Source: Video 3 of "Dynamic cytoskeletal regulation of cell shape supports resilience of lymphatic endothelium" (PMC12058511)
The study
The authors examine the shape, cell-cell contacts and cytoskeleton of the oak leaf-shaped (lobed) lymphatic endothelial cells (LECs) that line capillaries in mouse ear skin, using fixed tissue, intravital imaging, gene deletion and stretching of cultured cells.

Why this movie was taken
It is part of the description of actin in capillary LECs in living animals. It shows a dermal lymphatic capillary in the ear of a sedated 9-week-old Cdc42 flox/+; LifeAct-EGFP; Prox1-CreERT2 mouse (one floxed Cdc42 allele, a control genotype in this study). LifeAct-EGFP (grey) reports F-actin; tamoxifen at 6 weeks switched it on in LECs, and some LECs remain unlabelled. One panel, single-plane two-photon imaging; the paper says such movies were drift-corrected and smoothed over three frames. The printed clock runs from 00:00 to 07:28 (min:s). The caption gives 1.75 s per frame, but this file has fewer frames than that implies. Scale bar 50 µm.

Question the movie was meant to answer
Where is F-actin in capillary LECs in the living animal, and does its distribution change over minutes, and if so where?

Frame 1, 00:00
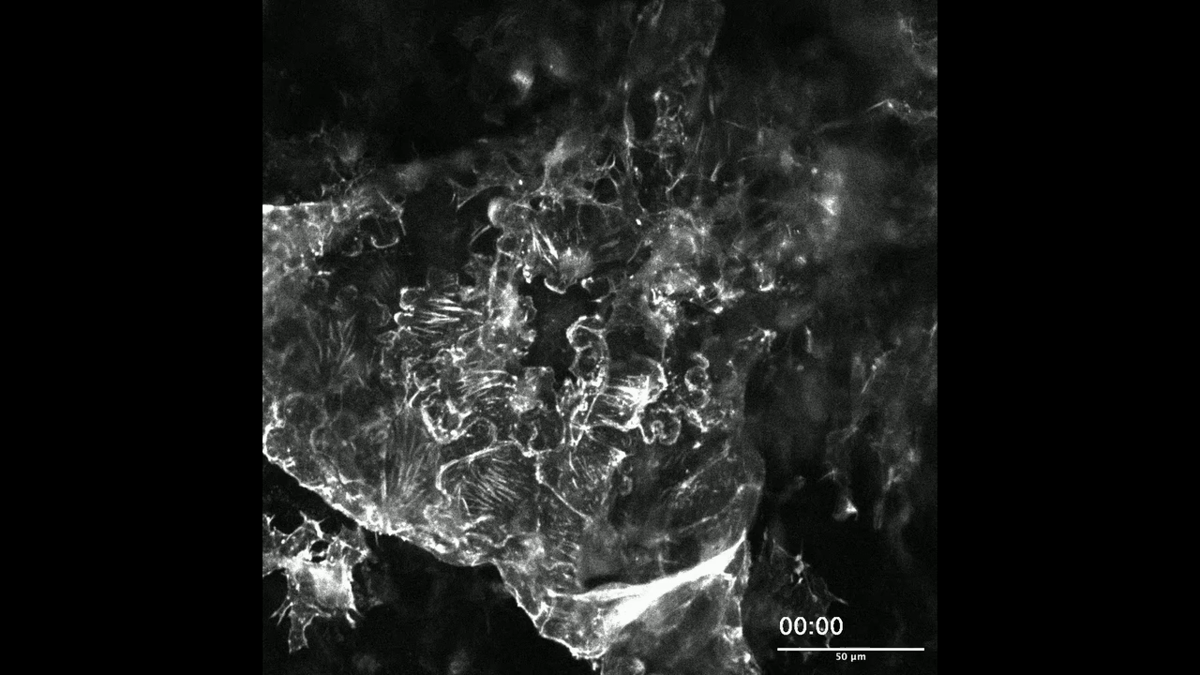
Lymphatic endothelial cells (LECs) form the single-layered wall of this dermal capillary, part of the blind-ended network that takes up interstitial fluid and immune cells. In capillaries generally, the lobed edges of neighbouring oak leaf-shaped LECs overlap and are pinned by discontinuous, button-like junctions containing VE-cadherin. The flaps between the buttons are thought to act as primary valves, letting fluid in while the cells stay attached as tissue pressure varies (PMC7274196). Such edges need an actin cytoskeleton that can hold or remodel the lobes, and CDC42 is a known regulator of it. This control animal keeps one working allele, so the movie asks where actin is stable or mobile over minutes in a living wall.

At the start, F-actin is already sorted into distinct pools. LifeAct-EGFP traces curled, scalloped cell margins, most clearly the rounded lobes mid-vessel, while roughly parallel bundles resembling stress fibres cross several cell bodies. Bright puncta dot the margins, perhaps at adhesions or small protrusions. A dark, jagged gap among labelled cells is probably an unrecombined LEC rather than a hole. The intense band across the lower vessel may be a fold or a valve-like structure; one plane cannot decide. The spiky cell outside the wall is of uncertain identity. One frame cannot show which pools turn over.

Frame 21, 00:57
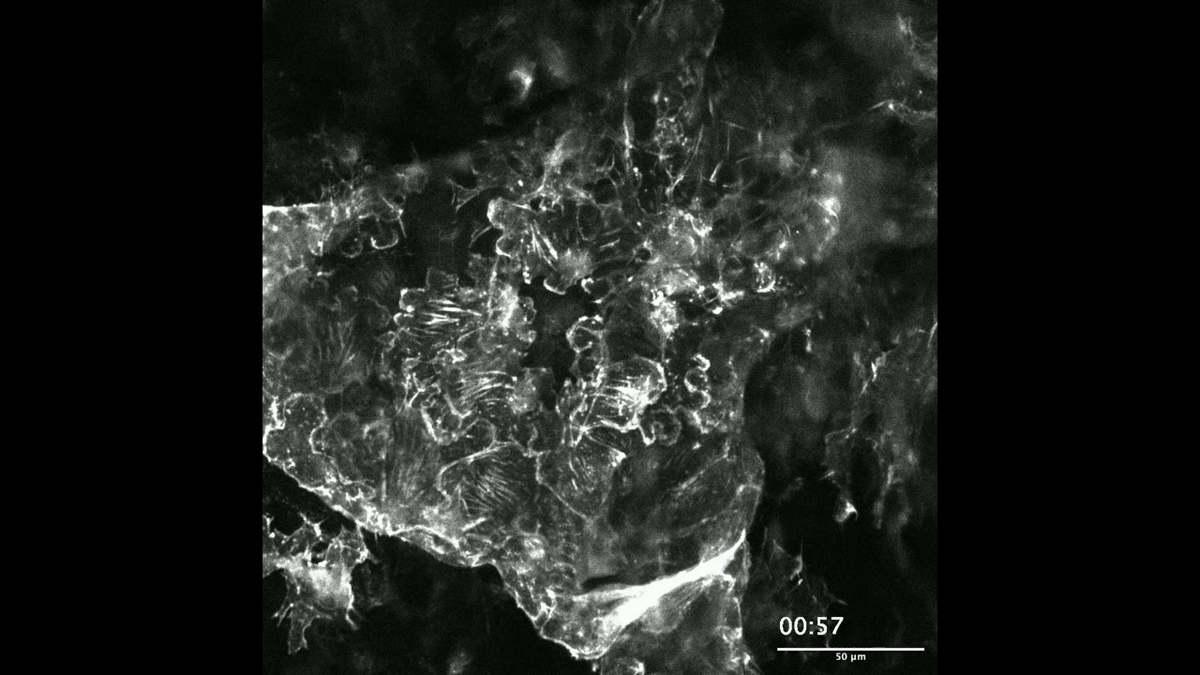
Over this first minute the LECs keep their overall shape and neighbours, while much of their F-actin loses definition in place. The parallel bundles left of the unlabelled gap keep their number, spacing and direction, as expected if they are fairly stable, load-bearing stress fibres, though stable bundles can still exchange subunits. The finely striated bundles toward the lower left, by contrast, already fade.

At the lobed margins, the lobe beside the gap keeps its outer border to within about half a micrometre while its bright rim fades and the free end of its lower rim curls inward. In the brightly bundled cell below it, a smooth arc becomes distinct along the upper edge, and the small scalloped lobe next to that cell loses some of its bright rim. Local actin turnover at the flaps could do this without moving the cells. However, the spiky cell outside the wall fades over the same minute, so the section has probably begun to shift in depth, and local fading alone is weak evidence for disassembly.

The gap keeps its jagged outline, consistent with an unrecombined LEC.

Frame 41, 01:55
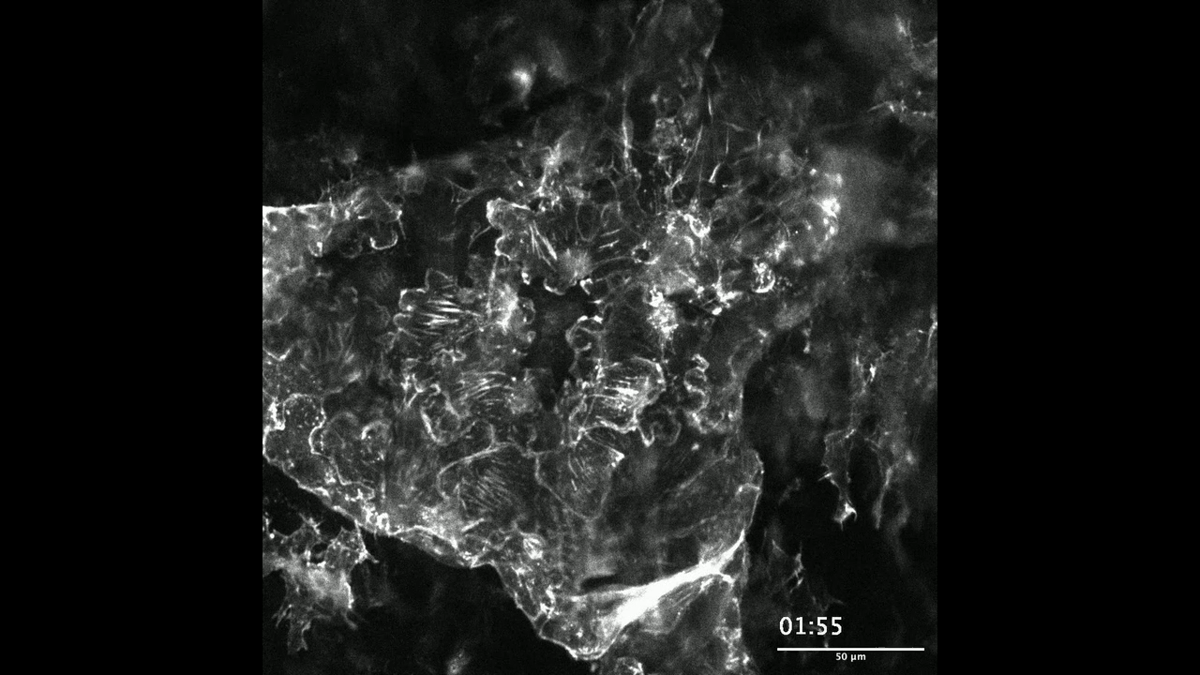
The LECs still hold their outlines and neighbours after nearly two minutes, so any actin turnover is happening within a wall that does not rearrange. The stress-fibre-like bundles left of the unlabelled gap keep their spacing and direction, which suggests they are under steady tension and anchored at the same sites.

Toward the lower-left margin, the finely striated bundles in two neighbouring cells gradually dim without changing direction, while the lobed rims and a hooked actin arc in the cells beside them become more distinct. Disassembly of bundles alongside assembly at the flaps would look like this. However, a bright structure outside the vessel also blurs over the same period, so the focal plane has probably shifted slightly through the curved wall, and I would not call this fibre loss.

The lobe beside the gap remains a compact loop, and the small scalloped lobe by the brightly bundled cell still has an incomplete rim. These lasting local differences make flap remodelling plausible, but focus could still contribute.

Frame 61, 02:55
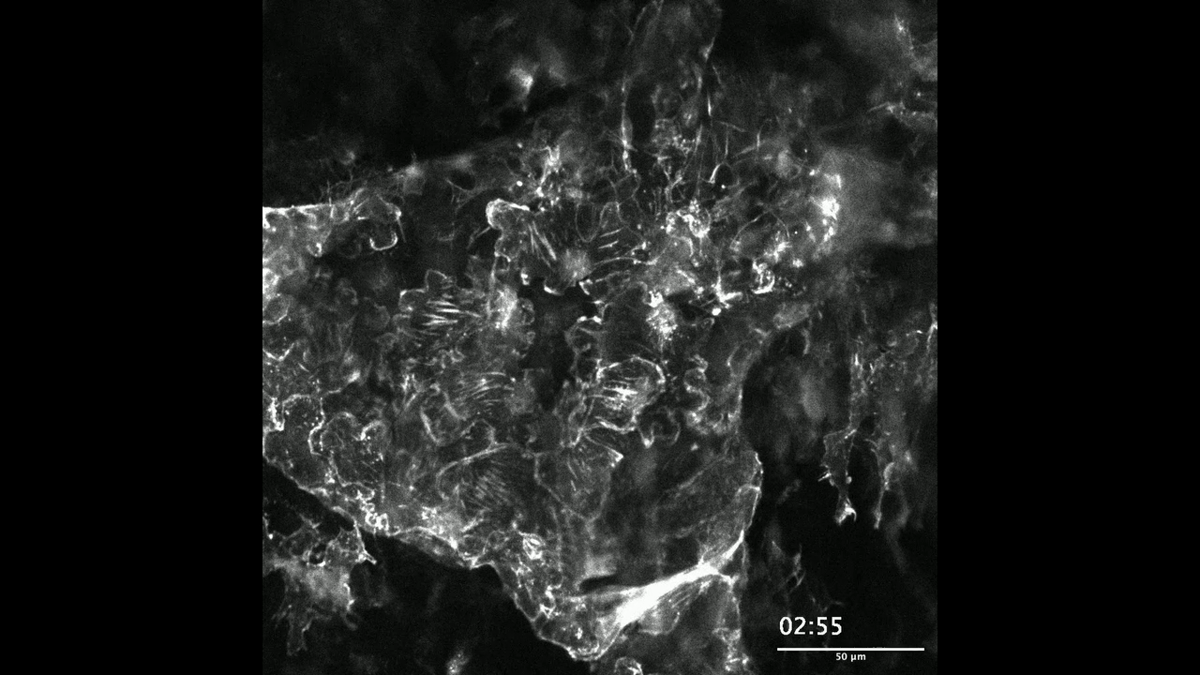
The LECs still keep their neighbours and overall outlines as they near the three-minute mark, while actin continues to change definition at the lobed margins. The rim of the lobe beside the unlabelled gap fades and looks more angular, but its outer border and the notch beneath it stay in place to within a fraction of a micrometre. The flap has therefore not advanced or retracted, and the change is one of rim signal, from actin turnover or from the edge leaving the plane. Toward the lower left, a neighbouring LEC's scalloped outline grows more complete around its hooked arc, while the punctate rim beside it holds its course.

The stress-fibre-like bundles keep their direction, but those left of the gap look weaker by the end. Their anchorage and alignment therefore seem more stable than their F-actin signal. Bundles and margins changing together again fits a slight focal shift, so net fibre disassembly is not established. Opposite changes in the mid-vessel and left-end rims would also be expected if a curved or tilted wall were slowly moving through the section.

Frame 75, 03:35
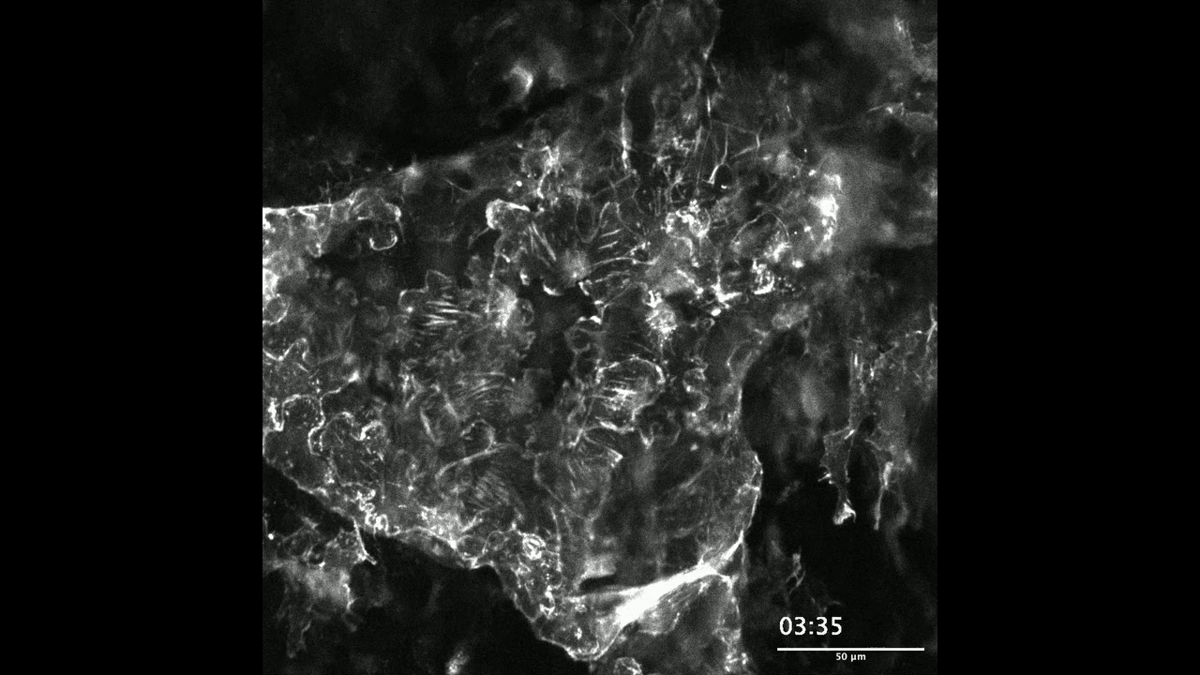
The LECs keep their neighbours and anchorage through this interval, while F-actin at several lobed edges gains or loses definition locally. Above and to the right of the unlabelled gap, a finger-like lobe becomes a clearer, narrower loop. Across the wall, the scalloped rim beside the brightly bundled cell gradually dims, and the small lobe beneath that cell loses more of its outline. Toward the lower left, neighbouring margins sharpen further. Opposite changes in separate flaps would fit local actin turnover without net movement of the cells.

The stress-fibre-like bundles left of the gap keep their number and direction, so their earlier weakening has not led to loss, while those in the brightly bundled cell look dimmer but stay in place. The spiky cell outside the lower-left wall also blurs as the margin beside it sharpens. Because the wall is curved, a small tilt or focal shift could therefore brighten some edges and dim others, so turnover is plausible but not proven.

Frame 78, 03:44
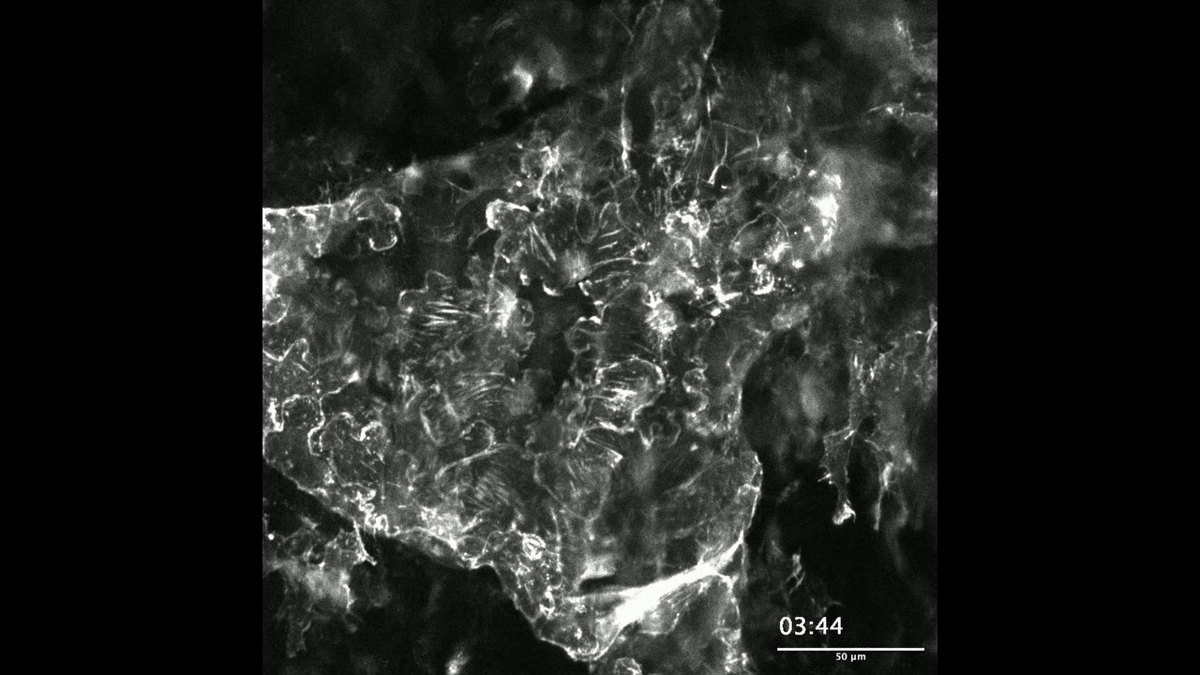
The LECs show almost no change over these nine seconds: cell outlines, neighbours and the anchorage of the stress-fibre-like bundles all hold. The bundles in the brightly bundled cell, and the finer striations in the cells below it, keep their number, spacing and direction. Any subunit exchange within them is therefore not altering their architecture on this timescale.

The lobed edges also stay put. The curled rim of the small lobe beneath the brightly bundled cell and the rim beside the unlabelled gap look a little clearer, but the whole field, including tissue without labelled cells, brightens by about an eighth over the same seconds. That is a change in illumination or detection, not in F-actin, and the border of the lobe beside the gap has not moved. Cortical actin can reassemble within seconds, but nothing here requires it; convincing remodelling would need a sustained change in lobe shape.

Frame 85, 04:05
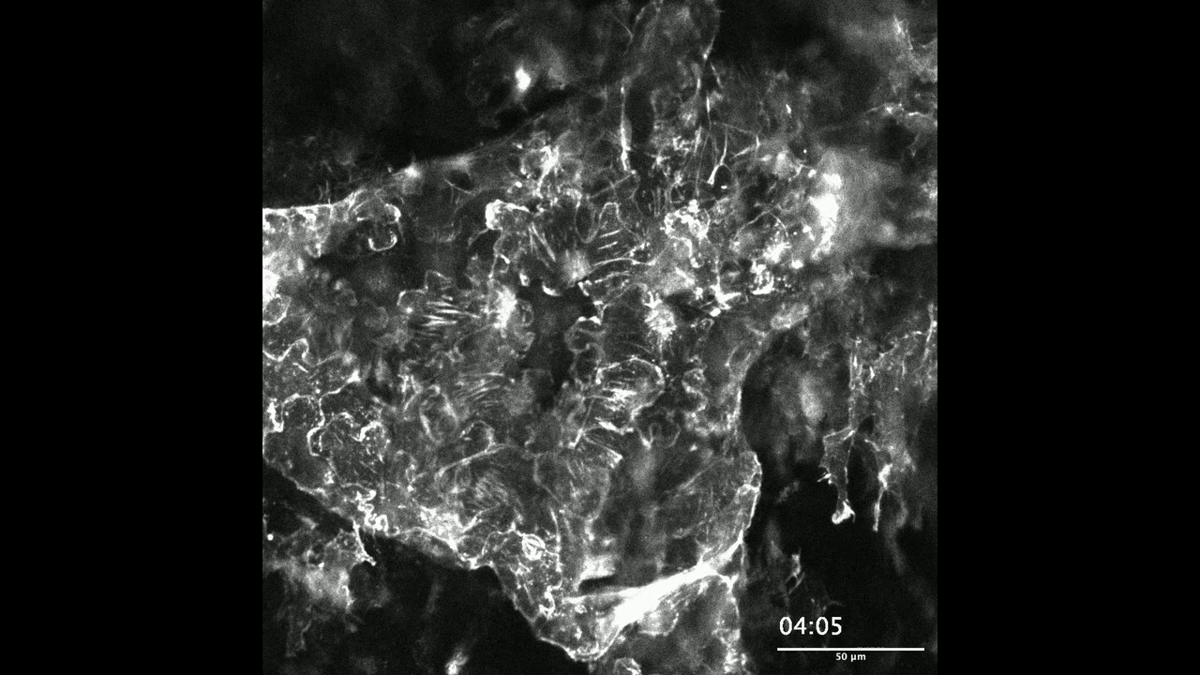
The LECs again keep their neighbours and outlines, and the stress-fibre-like bundles left of the unlabelled gap and in the brightly bundled cell stay in register. These bundles therefore still look like the stable, anchored part of the actin cytoskeleton over these 20 seconds.

The LifeAct-EGFP signal rises everywhere, in bundles, margins and also in tissue without labelled cells, by about one sixth. A rise this general reports a change in illumination or detection, continuing the one under way at 03:44, and is not actin assembly. At the actin-rich curved end of the wall it drives the bright clusters towards saturation, so they look thicker without having moved. Diffuse signal beyond that end rises somewhat more than elsewhere, so a small change in depth probably adds to it there.

At the flaps, the lobe beside the gap keeps its outer border and notch, and the small lobe below the brightly bundled cell keeps its ring. No lobe is remodelled visibly in this interval.

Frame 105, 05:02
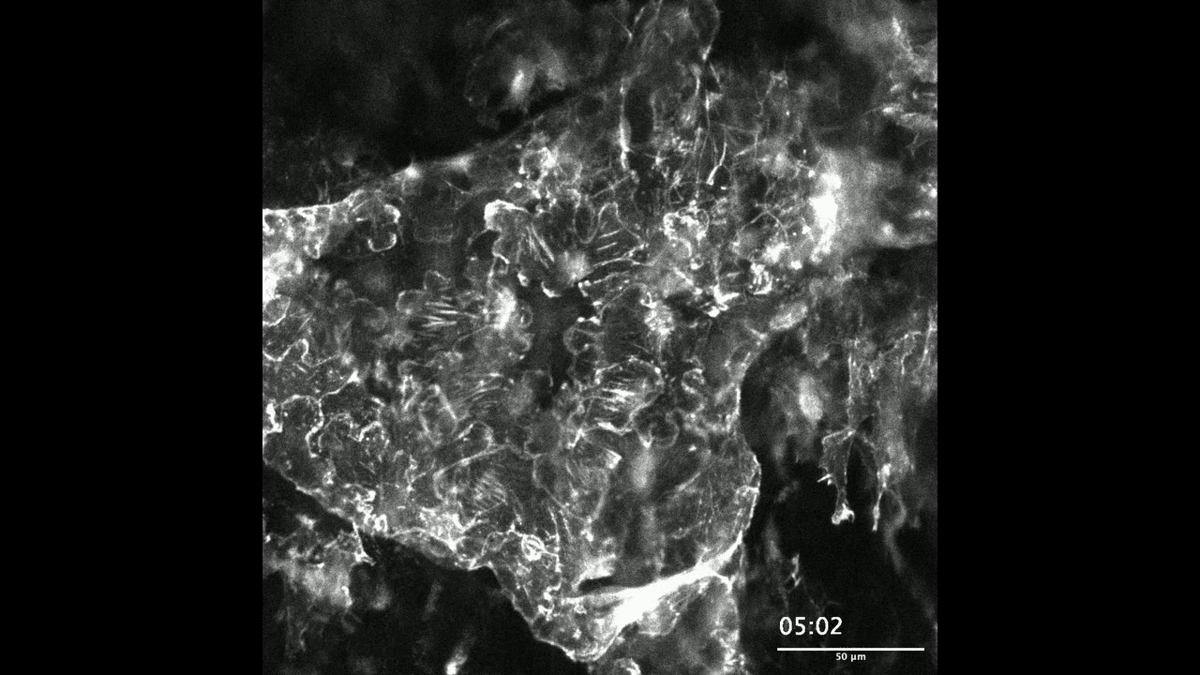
The LECs keep their neighbours and lobed outlines through this minute, which falls into two parts. For about 50 seconds the earlier slow trend continues: the bundles left of the unlabelled gap dim without moving, and the smooth upper arc of the brightly bundled cell becomes more angular while the bundles beneath it stay aligned. Then, from about 04:56, definition starts to change everywhere at once. The finely striated bundles toward the lower left begin to reappear in their old direction, and the small lobe below the brightly bundled cell sharpens in its old position.

Because labelled cells outside the wall change in the same few seconds, the tissue has probably started to shift back in depth, and those bundles were out of the section rather than dismantled. The angular upper arc could reflect local cortical turnover, but sectioning a curved edge at a different depth would look similar.

A diffuse glow below the small lobe has also strengthened, so something bright lies close to this plane there.

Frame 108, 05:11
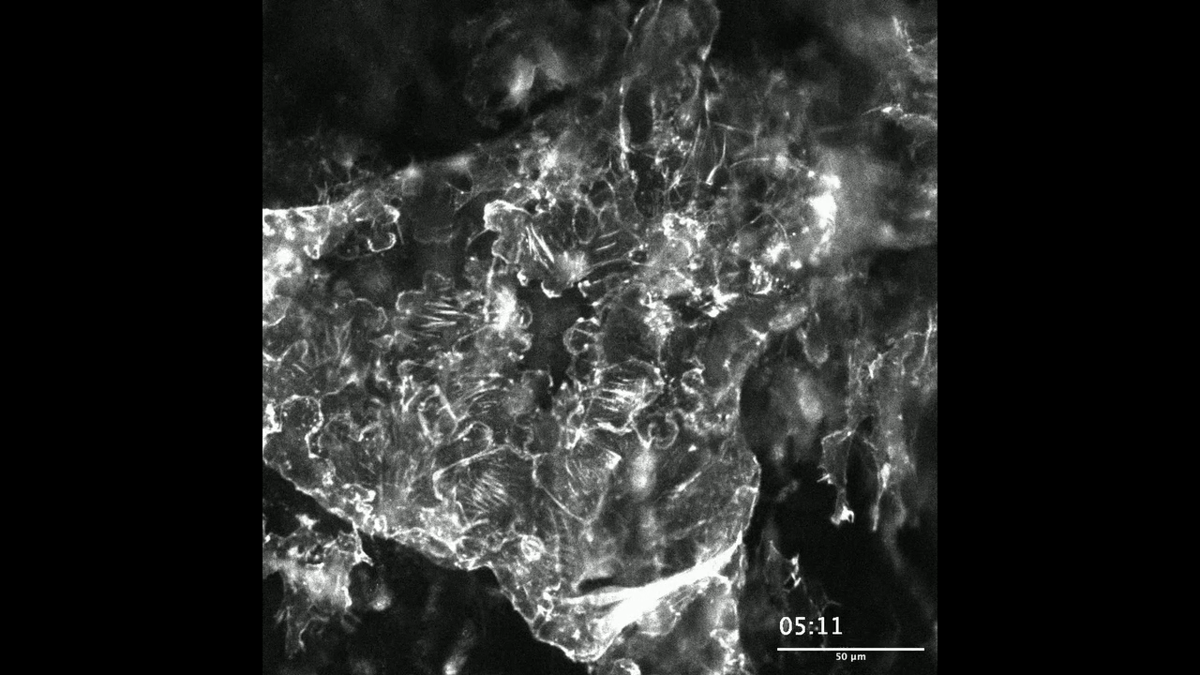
The LECs hold their outlines and neighbours over these nine seconds while the whole field changes definition together, the fastest change so far. Toward the lower left, the cell under the smooth arc and its neighbour show crisper parallel striations in their former direction. Closer to the left end of the wall, fine bundles emerge as the scalloped margins and hooked arc fade. This reverses the exchange at 01:55, so bundles and lobed rims probably sit at slightly different depths in the tilted wall, and that earlier dimming was unlikely to be disassembly. Cells outside the wall change in the same seconds, as a depth shift of the tissue would require.

At the actin-rich curved end, the fine arc sharpens along its old course while the surrounding haze falls. The lobe beside the gap regains a bright rim without moving its outer border, and the small lobe shows its inner curl again.

One structure does not simply return. A rounded body just below the small lobe, until now only a glow, comes into view, although the wall around it looks much as it did minutes earlier without it. It has probably moved relative to the wall, and similar bodies outside the wall brighten too.

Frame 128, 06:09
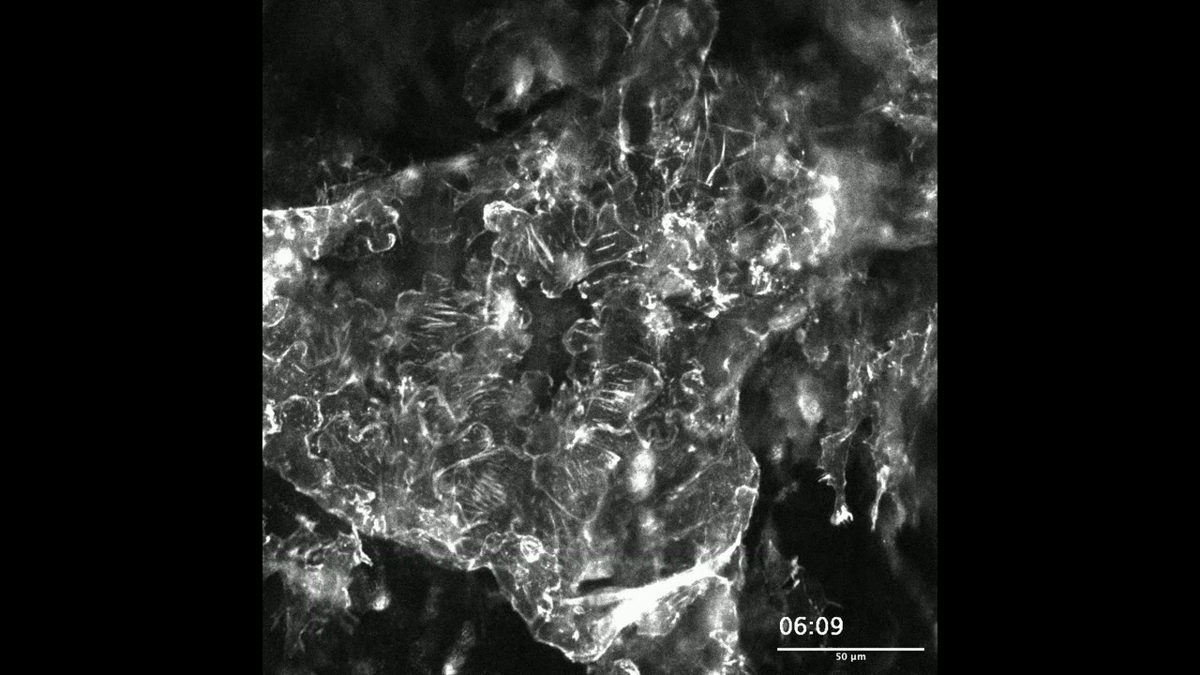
The LECs keep their neighbours and anchorage through this minute, and the actin exchange near the left end of the wall runs backwards again. The fine bundles there gradually fade over the first half-minute, while the scalloped margins and hooked arc return. Most of the wall now closely repeats patterns seen minutes earlier, most faithfully the bundles, which supports bundles and overlapping flap edges lying at slightly different depths as the tissue drifts, with the bundles perhaps on the matrix-facing side.

A few lobed margins do not repeat. A small closed actin loop just below the bundles left of the unlabelled gap, present for the first four minutes, is now a bright band over a diffuse patch, and at the left end the hooked arc gains an extra curled limb at its notch. Because the bundles beside them return to their old pattern, depth alone explains these poorly, and local remodelling of the lobe edges is plausible, though a tilted edge could mislead.

Beneath the smooth arc, the striated bundles soften again. The small lobe's ring fades as the rounded body next to it brightens, possibly in another layer. The lobe beside the gap keeps its outer border.

